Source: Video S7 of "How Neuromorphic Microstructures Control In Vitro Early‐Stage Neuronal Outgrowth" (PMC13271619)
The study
The authors print arrays of thin, stubby or mushroom-shaped artificial spines at three densities by two-photon polymerization, coat them with poly-L-lysine, and culture primary cortical neurons from 9-day chicken embryos on them. They examine early outgrowth, growth cones and adhesion.

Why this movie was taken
It is one of nine recordings covering each shape and density, here the thin shape. The supplement's heading says medium density but its description says low density (0.045 spines/µm²), as does the main text for Videos S7-S9; low density is more likely. Single-panel brightfield (the figure legend says phase-contrast), inverted Zeiss microscope, 37°C, no fluorescent markers or stated genetic modification. It covers the first 24 h of culture in 73 frames; evenly spaced frames would be about 20 min apart, but the interval is not stated. No clock, scale bar or labels are visible in the supplied frames, and which marks are microstructures is not indicated.

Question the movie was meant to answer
How do neurons and their neurites behave during the first day on this array, including direction, length and shape over time?

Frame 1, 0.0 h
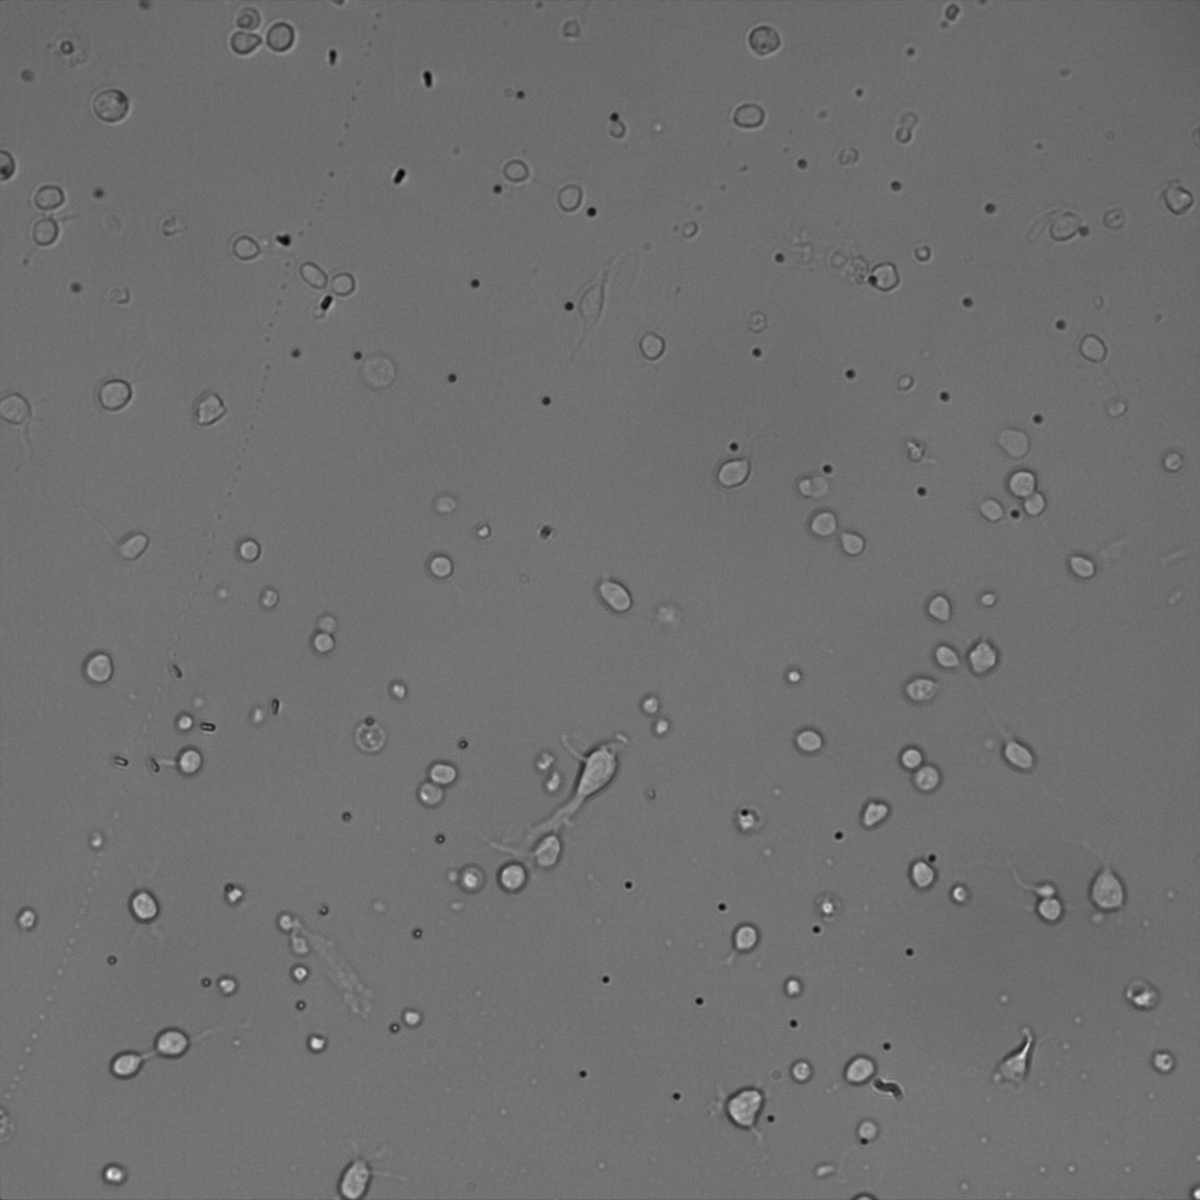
These are dissociated embryonic chick cortical neurons at the start of rebuilding their shape. Dissociation shears off most processes. The negatively charged cell surface then binds the poly-L-lysine coat, and in other cultures actin-driven filopodia and lamellipodia probe the substrate before microtubules invade some of them and consolidate neurites. A growth cone at each tip pulls against its adhesions and steers. The experiment asks whether thin artificial spines, offering local anchorage and curvature, alter where neurites go, how long they grow and what shape they take.

Most cells are still round or oval and process-free, so they have settled but barely polarised. A minority are ahead: several somata carry one or two fine neurites, and a large cell near the centre of the field extends a thick, branched process to a neighbouring soma. Recording therefore probably began some time after plating. That large cell and a few flattened, spindle-shaped ones could be non-neuronal, which brightfield cannot settle. Small shrunken bodies and granular remnants are probably dying cells and debris from dissociation.

The dark dots are very probably the printed spines. They form square patches about three soma diameters apart, and the medium-density field of the same dish shows similar dots at a third of that spacing. They are far sparser than the stated density, so most cells here touch none.

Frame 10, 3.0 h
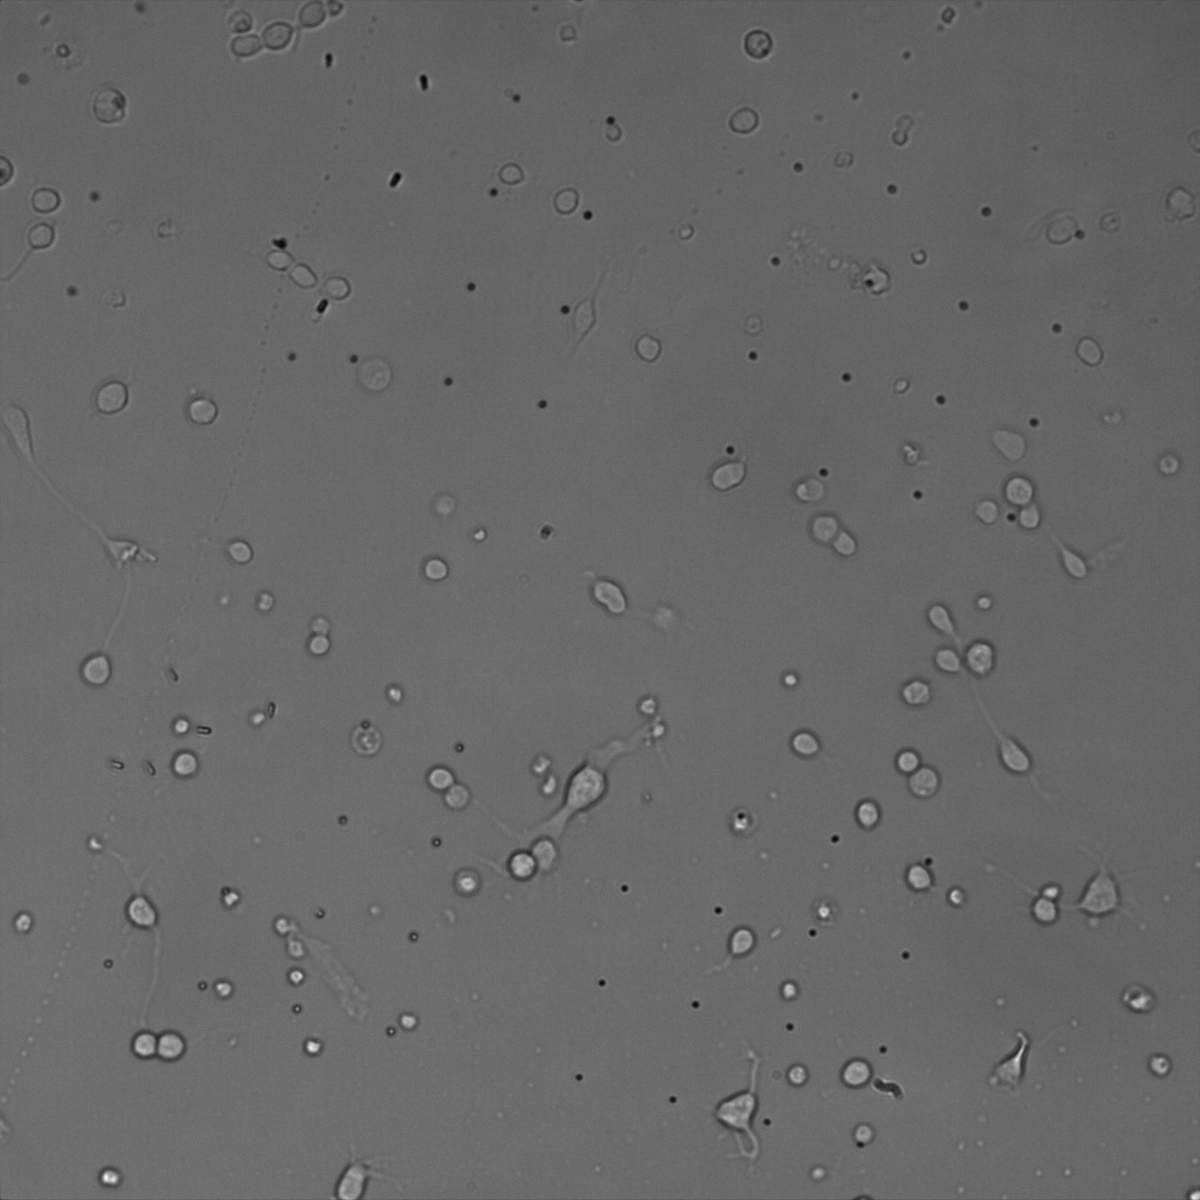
Some of the neurons have moved from settling to building and tensioning neurites, though many stay round. In the lower left, two somata joined by a short process drew together, mostly within the first 1.3 h, and now touch. The process probably shortened by actomyosin contraction that overcame soma adhesion. A nearby neuron began with only short processes at both ends; one of these then grew to about three soma diameters, mainly after 1.3 h, and reached this pair. The multipolar cell at the bottom, spiky but compact at first, has also put out two stout arms.

At the left edge, a soma has elongated along a neurite leading to a flattened neighbour, which a lower round cell also reaches, making a three-cell chain. The large central cell has extended a broad process toward two small bodies while its soma shifted the other way, so it is remodelling at both ends.

The longest new processes end near other cells, so contact or chance may matter as much as topography. The dark dots hold their spacing, as fixed structures would, but no neurite clearly follows them.

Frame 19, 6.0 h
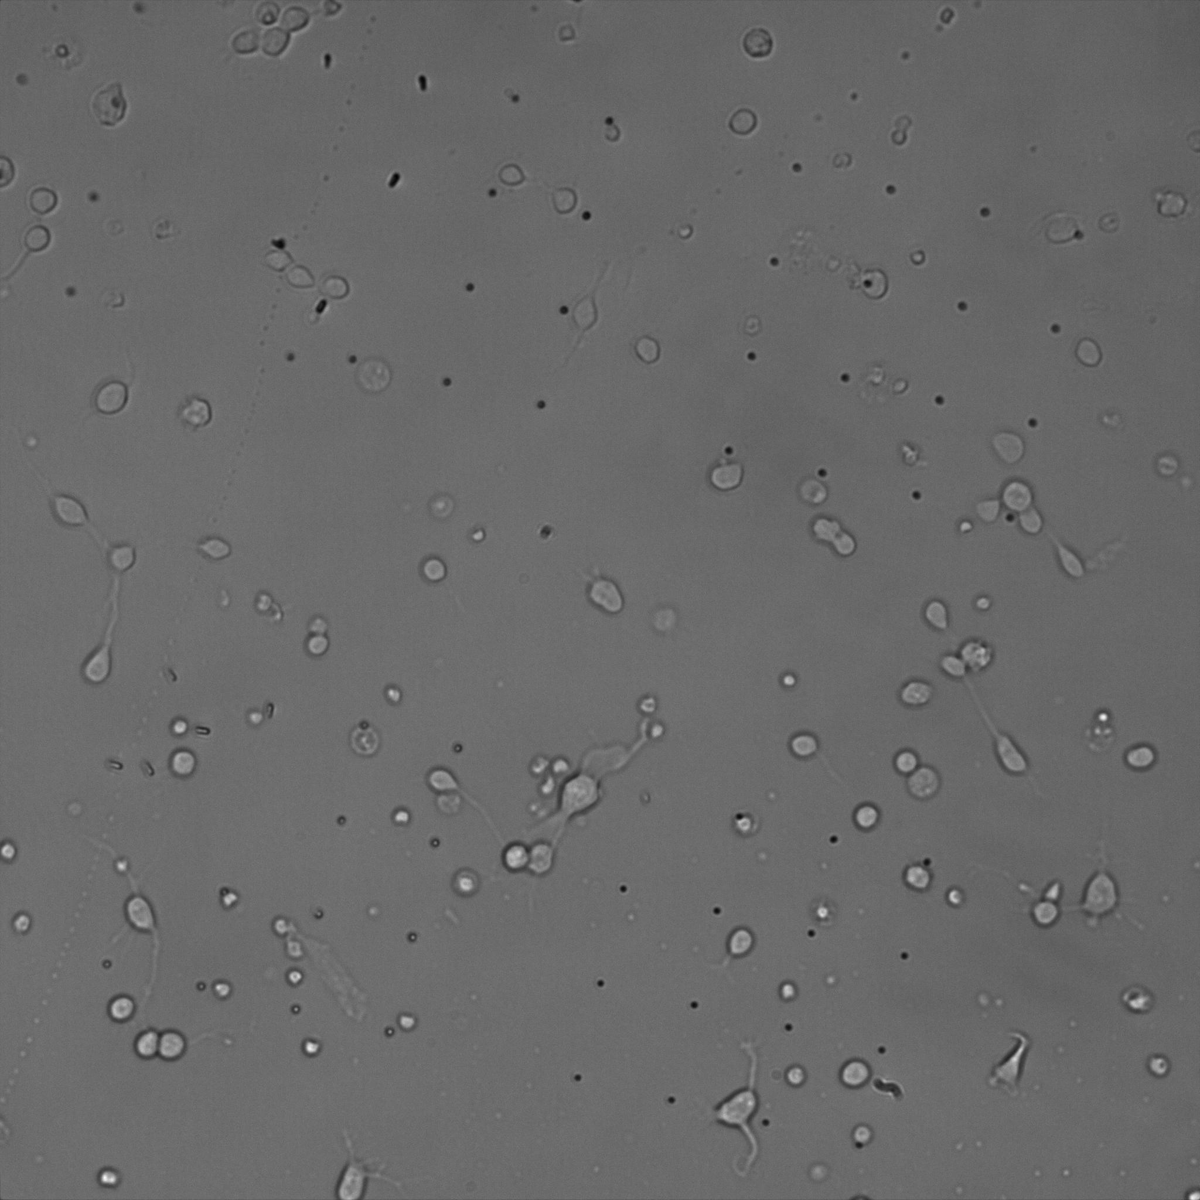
Some neurons are now moving their cell bodies along established processes. In the left-edge chain, the elongated soma stayed almost still until about 5 h, then advanced roughly two soma lengths in an hour toward its neighbour, more than one soma diameter of it within 20 minutes, leaving a thin trailing process. This burst resembles the saltatory somal translocation of other migrating neurons, where tension along the leading process and actomyosin contraction help move the soma and nucleus [PMC7490296]; neurite shortening could contribute. Meanwhile the flattened neighbour became compact, and the lower cell turned teardrop-shaped as its connecting process thickened, consistent with consolidation under tension.

Elsewhere, one of a round pair beside the large central cell became teardrop-shaped as its neurite became distinct, reaching the central cluster. In the lower left, a small body attached to the neuron's forked upper outgrowth shifted toward its soma after 5.3 h. A large cell in the right-hand cluster turned lobed at 3.3 to 4.0 h, rounded up again, and is lobed once more at 6.0 h, so it is blebbing reversibly and need not be dying.

The moving soma follows an existing process and shows no evident alignment with the dark dots, so guidance by spines remains unsupported.

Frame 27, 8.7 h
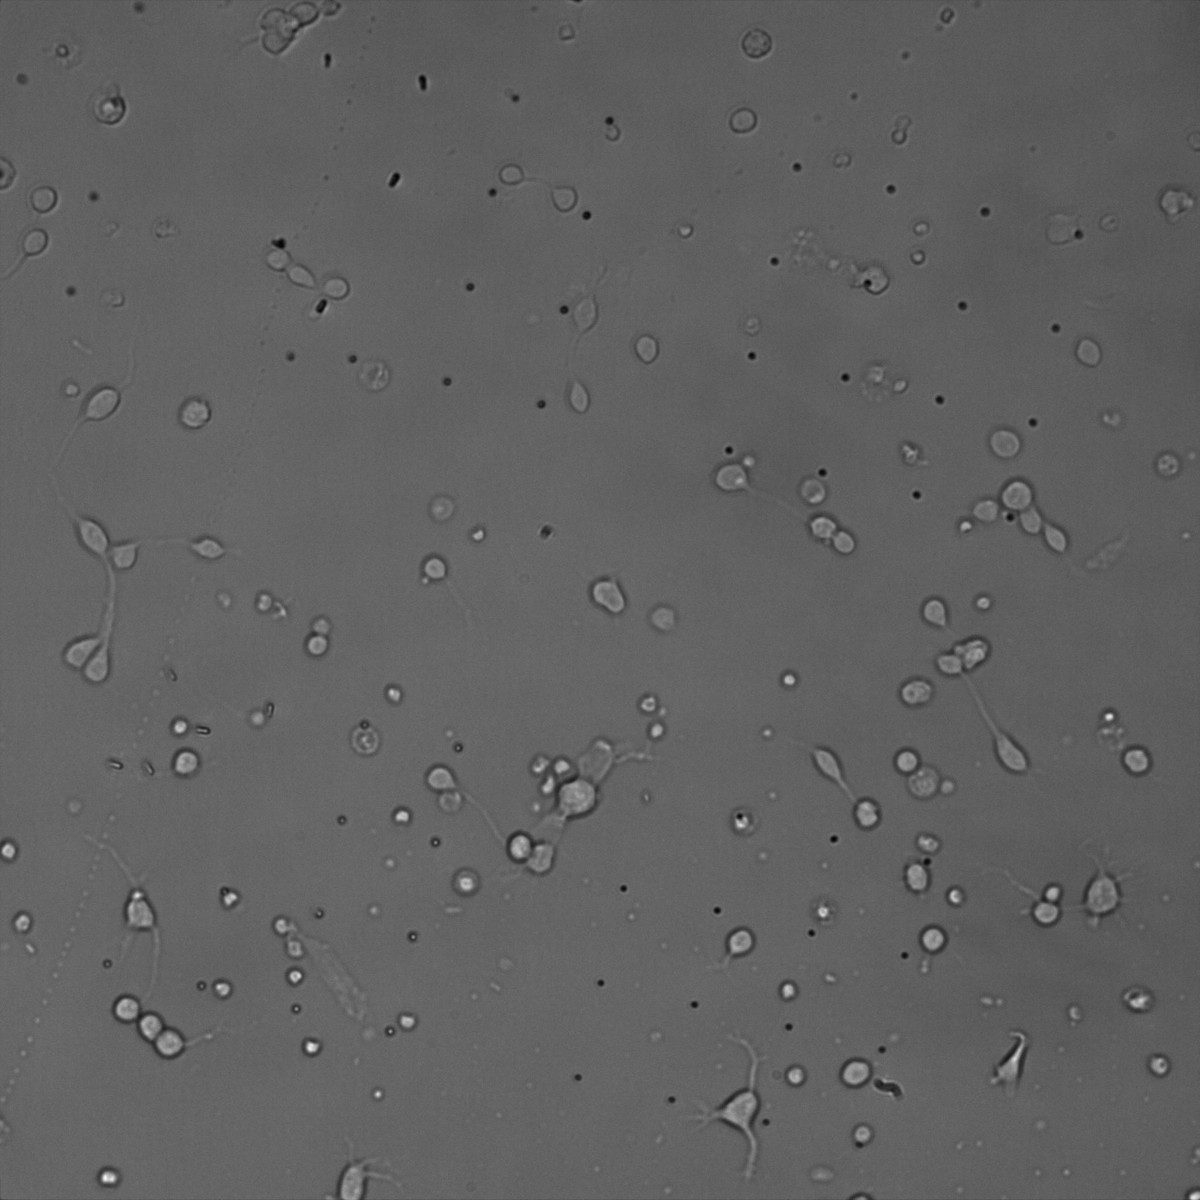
The neurons are knitting together into chains, by neurite contact and by moving somata. At the left edge, the migrating soma closed most of its remaining gap within the first 20 minutes, then stopped against its neighbour. By 7.0 h its trailing process was continuous with a neurite from the cell above. That link starts as a smooth bow and by 8.3 h is bent into a kink, as it would be if pulled from both ends while stuck down in the middle. By 8.3 h a spindle-shaped cell also reaches this hub, and a newly landed cell settles and elongates beside the lower soma, probably by adhesion to existing membrane.

Somata are moving elsewhere too. One right of the central cluster advances along its own neurite, which now touches another cell, and a spindle neuron begins moving up its process into the right-hand cluster after 8.0 h. In the upper centre, a cell that landed at about 7.3 h is met by a neighbour's process within 20 minutes. A previously neurite-free cell right of centre has extended one process to a pair, and the lower multipolar cell has added a branched arm.

Most new links end on cells and none clearly tracks the dark dots, so cell contact remains the better-supported influence than topography.

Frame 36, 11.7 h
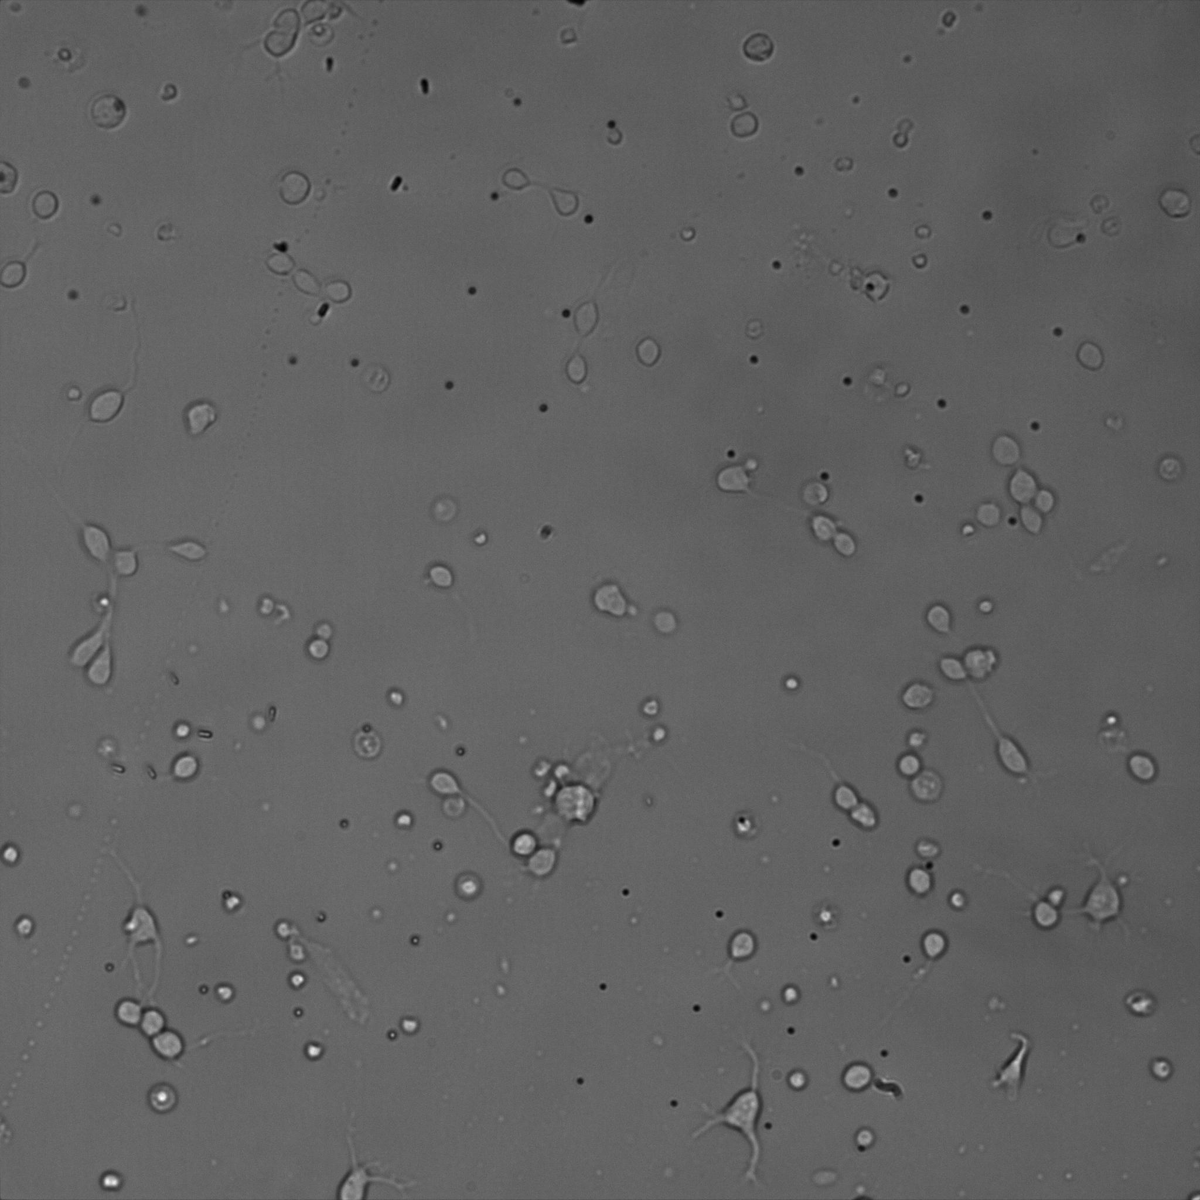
The neurons now repeatedly reel their cell bodies along neurites already laid down. The soma at the upper left edge stayed put until about 10 h, advanced about one soma length by 11.3 h, then slowed, and a thin process now trails where it had been. The spindle-shaped neuron right of the central cluster moved mainly before 9.3 h and ended against its target, and another joined the right-hand cluster by 9.3 h, its thin trailing process still running back to where it began. These stop-and-go movements again fit somal translocation, probably driven by actomyosin. In the upper centre, by contrast, the newly landed cell draws toward its partner slowly as their link shortens.

Neurite initiation is asynchronous and reversible: a lower-right cell with only a short stub put out a fine process at 10.0 h, showed only a stub again by 10.3 h, then regrew it to nearly three soma diameters. The lower multipolar cell has simplified its branched arm, suggesting pruning alongside growth. The large central cell turned coarsely granular as its broad processes faded, probably through injury or early death.

The left hub's upper link still bends. Spine guidance is still not evident.

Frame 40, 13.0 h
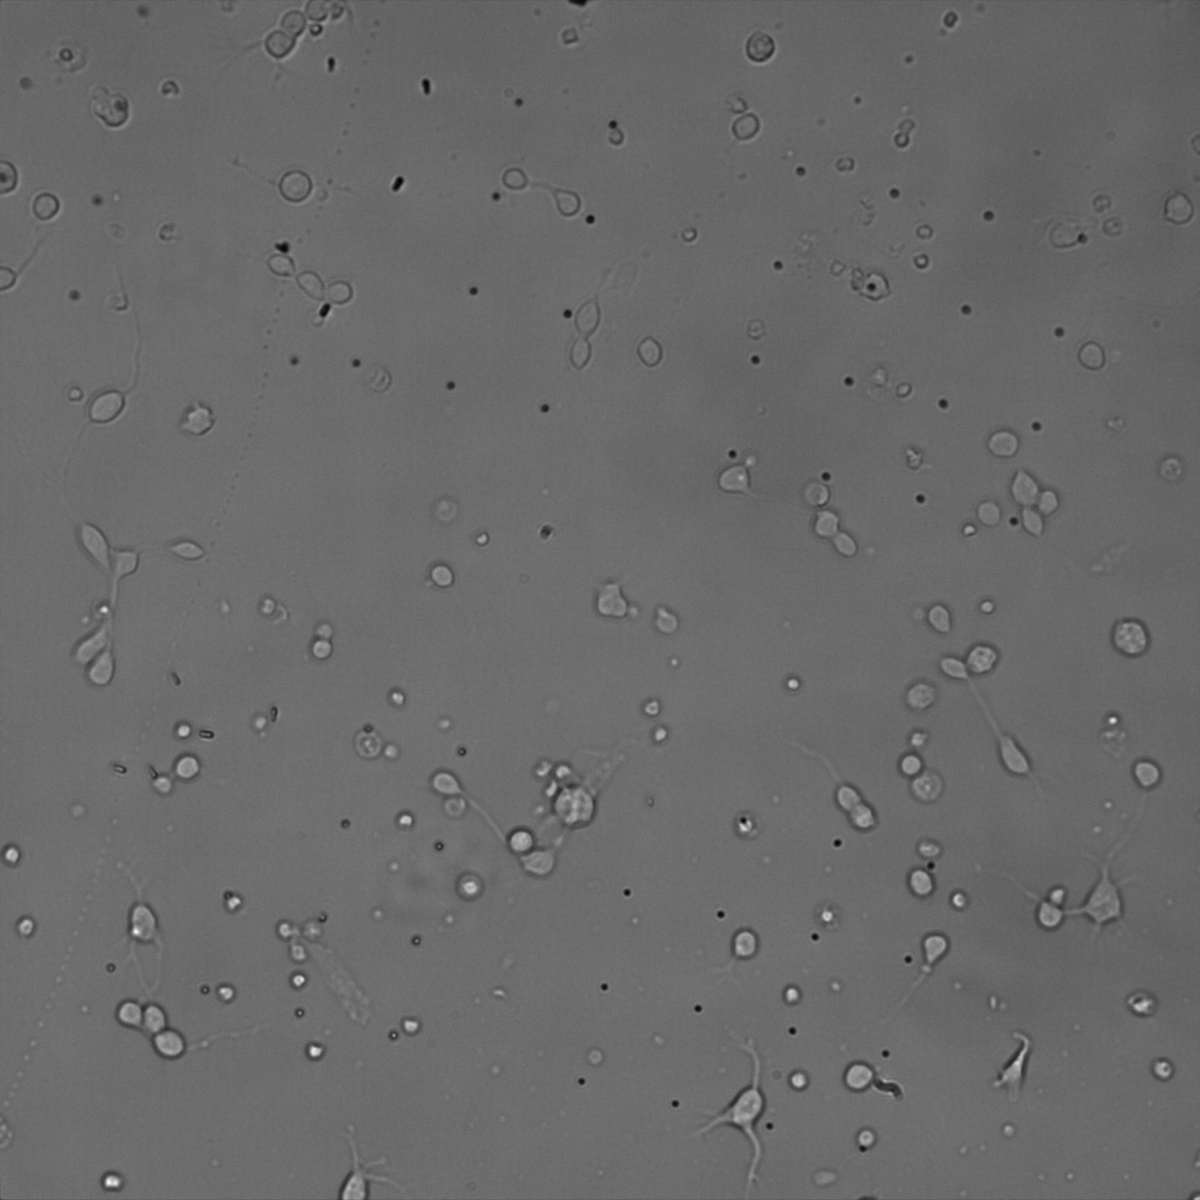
The neurons are testing contacts while holding most of those already made. The multipolar cell at the lower right gained a process linking it to a round cell above, essentially within the first 20 minutes, and still has it. It already had branched upper outgrowths pointing that way, so one of them probably caught an adhesive membrane, though growth from the other cell is possible. The teardrop neuron right of centre keeps its long neurite to a neighbouring pair. That neurite looks fainter, but its contrast falls smoothly from about 9.3 h, as expected if it drifts out of focus, and not abruptly as a retraction would.

At the left hub, one of the lower somata blebbed briefly at 12.0 h and recovered, while the chain kept its layout. A large granular cell landed at the right by 12.7 h and remains process-free.

A fine dotted line also crosses the field. It is a single, irregularly spaced row, unlike the lattice of dark dots, so it is probably not part of the spine array, and no neurite follows it.

